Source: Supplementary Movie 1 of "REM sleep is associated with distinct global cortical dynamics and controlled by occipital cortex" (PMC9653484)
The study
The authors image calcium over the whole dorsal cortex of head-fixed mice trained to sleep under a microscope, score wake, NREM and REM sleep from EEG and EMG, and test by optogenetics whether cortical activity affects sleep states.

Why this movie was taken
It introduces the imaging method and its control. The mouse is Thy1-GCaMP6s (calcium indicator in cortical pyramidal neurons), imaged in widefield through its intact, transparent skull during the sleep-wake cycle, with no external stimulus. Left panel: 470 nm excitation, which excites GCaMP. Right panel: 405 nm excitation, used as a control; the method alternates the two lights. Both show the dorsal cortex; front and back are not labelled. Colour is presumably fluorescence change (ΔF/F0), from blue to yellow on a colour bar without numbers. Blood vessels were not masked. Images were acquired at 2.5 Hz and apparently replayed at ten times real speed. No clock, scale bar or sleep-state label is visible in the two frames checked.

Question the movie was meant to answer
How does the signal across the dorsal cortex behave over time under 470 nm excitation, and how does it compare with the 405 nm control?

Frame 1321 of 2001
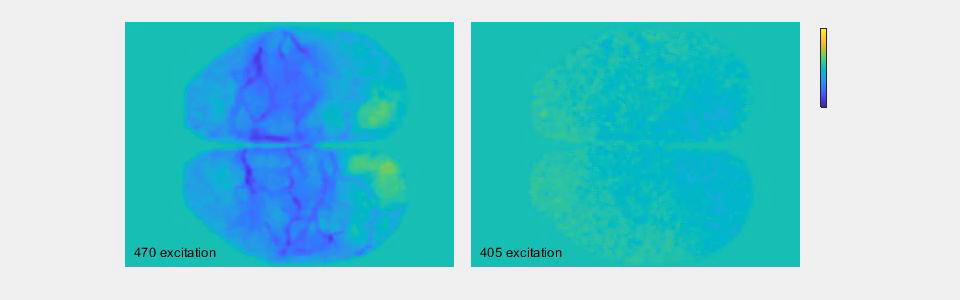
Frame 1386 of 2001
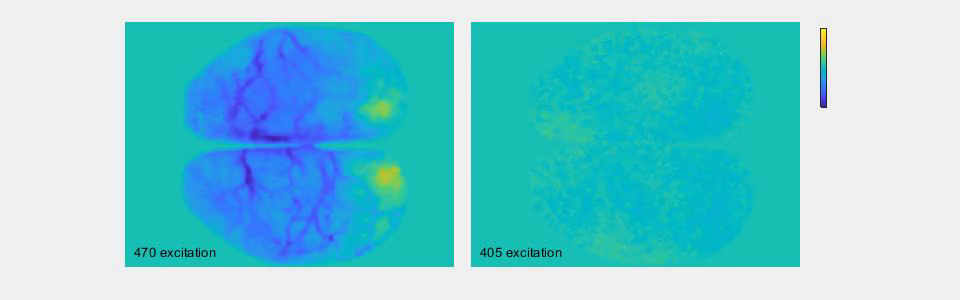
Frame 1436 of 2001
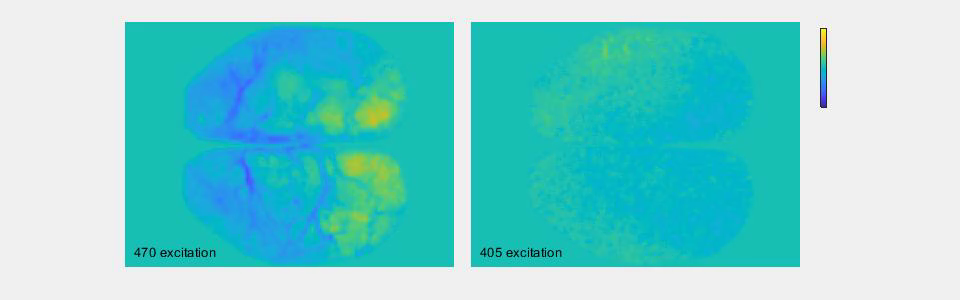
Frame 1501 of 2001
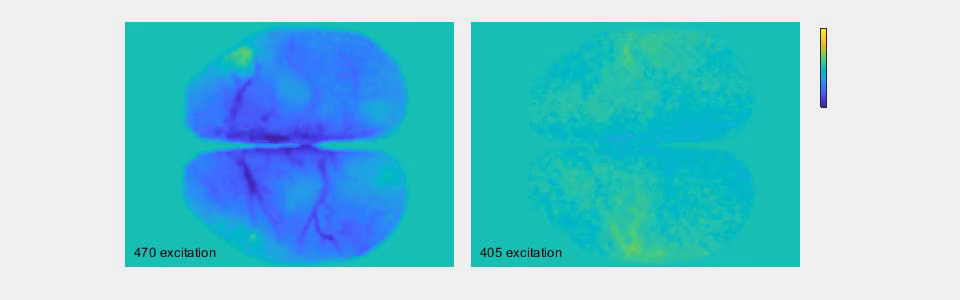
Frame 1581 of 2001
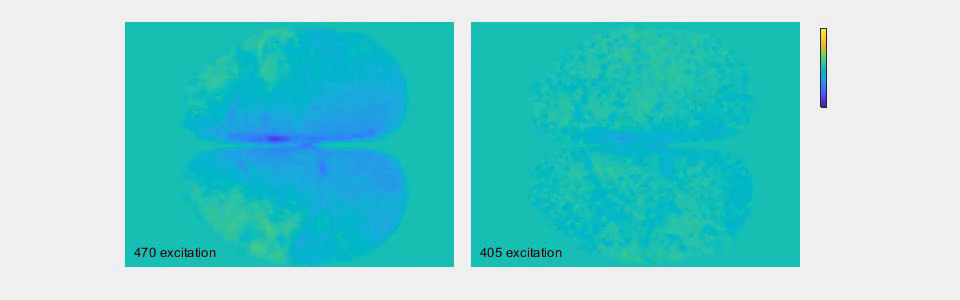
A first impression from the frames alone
Vessel contrast at 470 nm changes sign before the posteromedial lead begins and stays reversed through the REM-like phase. Seen: vessel lines are brighter than neighbouring cortex during earlier activity (frames 58, 401, 972, 1029) and still at 1143. Dark vessel segments cut through raised cortex at 1201, about 14 s before the sustained posteromedial lead (1237). They then stay dark through bursts (1258, 1372, 1436) and troughs (1386, 1501, 1543), and have nearly gone by 1581. In earlier phases vessel lines were bright in bursts and dark in troughs (676, 1121), as if following cortex with larger swings; only in the REM-like phase do they separate from burst phase. The 405 nm panel shows almost no match. Inference: a slow vascular state change (dilation, or a shift in blood oxygenation) may begin before the neuronal pattern is obvious, possibly as a forerunner of REM sleep. An added conclusion beyond the notes is the timing. Weakness: brief vessel darkening also occurs earlier (915-931), and few frames lie between 1143 and 1237.

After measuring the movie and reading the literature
Cortical vessels darken deeply in REM-like sleep
In a calcium movie of one sleeping mouse's brain, surface vessels turn much darker than the tissue around them through one REM-like phase, probably because brain blood is known to increase in REM sleep, while the small darkening just before it is no deeper than seven other brief reversals that did not lead directly into such a phase.

Cause and sleep state are untested here: Movie 1 has no EEG, vessel diameter or haemoglobin trace, and it holds a single REM-like episode. The test for a forerunner came out against it.

During REM sleep the mouse cortex is known to fill with blood. Haemoglobin absorbs the blue light that excites GCaMP and the green light it emits, so widened surface vessels should look like shadows. Under 470 nm light the large vessels are brighter than flanking cortex early on (+0.08 to +0.11 of the colour half-range, frames 1-600) and much darker in the REM-like phase (-0.20, frames 1300-1560), in every sampled frame and in 9 of 9 segments. The change sits on the vessels at zero displacement, which argues against movement. Vessels are also dark in labelled REM in 4 of 4 other movies, though two lack a non-REM baseline and all look globally regressed. In Movies 4 and 5 the darkening follows occipital bursts, and in Movie 1 it keeps a modest burst link (r=-0.42), so it is not purely slow.

The reader's added claim was that the reversal precedes the neuronal pattern. Contrast does cross zero at 1193, about 22 s before the posteromedial lead exceeds its earlier range at 1249. But seven other reversals of 8-35 s do not lead directly into a REM-like phase. The pre-REM dip is no deeper (filtered minimum -0.062 against -0.061), and 0 of 5 vessels average below their own earlier 5th percentile. In its favour, only 2.7-4.1% of equal windows are as low. Contrast partly recovers, and the large step has its half-point at 1293, about 18 s after the lead. In Movies 2 and 3 contrast leaves its pre-REM range 6.6 and 10.6 s after the REM label.

A small true forerunner cannot be excluded, because it is published: shadows deepen from about 50 s before scored REM (PMC13408869), and arteries start dilating in intermediate sleep (PMC9941497). The source paper masks vessels, regresses the global signal and admits haemodynamic contamination to reviewers; I found no vessel-by-state plot, but viewed only Figs. 1 and 6.

The 405 nm panel shows no REM vessel darkening (0.000), which counts against a simple volume effect. That panel also holds little shared signal (5.7% of variance against 73%) and may have been regressed, so its silence does not clear the 470 nm signal of blood. Overall: a real change, probably a known vascular effect, with an unproven forerunner.

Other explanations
1. Brain motion or focus shift (about 4%). For: unregistered movie. Against: zero-shift match, single-trough profiles, no matching dark vessels in the interleaved 405 panel.
2. Neuronal signal only, vessel pixels having a different gain (about 8%). For: r=-0.42 with cortex inside the phase; burst-linked contrast in Movies 4-5. Against: slope only -0.05 while contrast stays near -0.2 through peaks and troughs.
3. Global signal regression or display artefact (under 5% for Movie 1's 470 panel, whose global mean still carries 73% of block variance). It could shape Movies 2-5 (0.7-1.8%) and perhaps the 405 panel (5.7%); not provable from display colours.
4. Oxygenation rather than volume as the main blood effect (about 30% within the vascular reading). For: oxy- and deoxyhaemoglobin differ more at 470 than near 405 nm (established knowledge), which could explain 405 silence. Against: nothing measured.
5. True pre-REM vascular forerunner in this episode (about 30%). For: published lead of about 50 s; only 2.7-4.1% of other windows as low. Against: 7 similar reversals without a REM-like phase, 0 of 5 vessels beyond their earlier 5th percentile, recovery at 1241-1261, 0 of 2 in Movies 2-3.

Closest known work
Nearest: PMC13408869 (Commun Biol 2026; opened). Widefield imaging through intact skull in sleeping mice; fluorescent-protein signal falls as blood volume rises, from about 50 s before scored REM onset, with a larger step at REM, posterior about 15 s before anterior. Same: method, REM darkening, a pre-REM vascular phase. Differs: purpose-built volume signal and scored episodes. Left as new: only that an uncorrected GCaMP movie shows it as vessel-minus-cortex contrast while its 405 panel does not.
PMC9941497 (Nat Commun 2023; opened): two-photon; slow arterial oscillations in NREM, dilation starting in intermediate sleep and lasting through REM. Differs in measuring diameter.
PMC7758068 (eLife 2020; opened): arterioles about 20% dilated in NREM rising to about 40% in REM; total haemoglobin rises slowly at NREM-to-REM.
PMC12119086 (eLife 2025; opened): vessel size and oxygenation occlude GFP fluorescence; no sleep in the passages read.
PMC6299136 (Nat Commun 2018; abstract only): brain-wide hyperaemia in REM.

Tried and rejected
Motion or focus (zero shift, single-trough profiles). Repeated frames (smallest successive difference 1.8 grey levels). Circular mask in Movie 1: early-derived and REM-derived masks give nearly the same trace. Vessels as a scaled copy of cortex: weak (r=0.36). Posterior-to-anterior spread of vessel darkening: half-points 1281-1325, too coarse to order. Clean infraslow rhythm: peaks broad (98, 74, 42 s), autocorrelation only 0.24, not claimed. 405 nm as a clean null: rejected; low shared variance, a small dip at 1189-1241 (-0.023, reached by 10% of other windows), weak and inconsistent correlation with 470 nm contrast (0.15, 0.40, -0.51, 0.03 in four epochs).

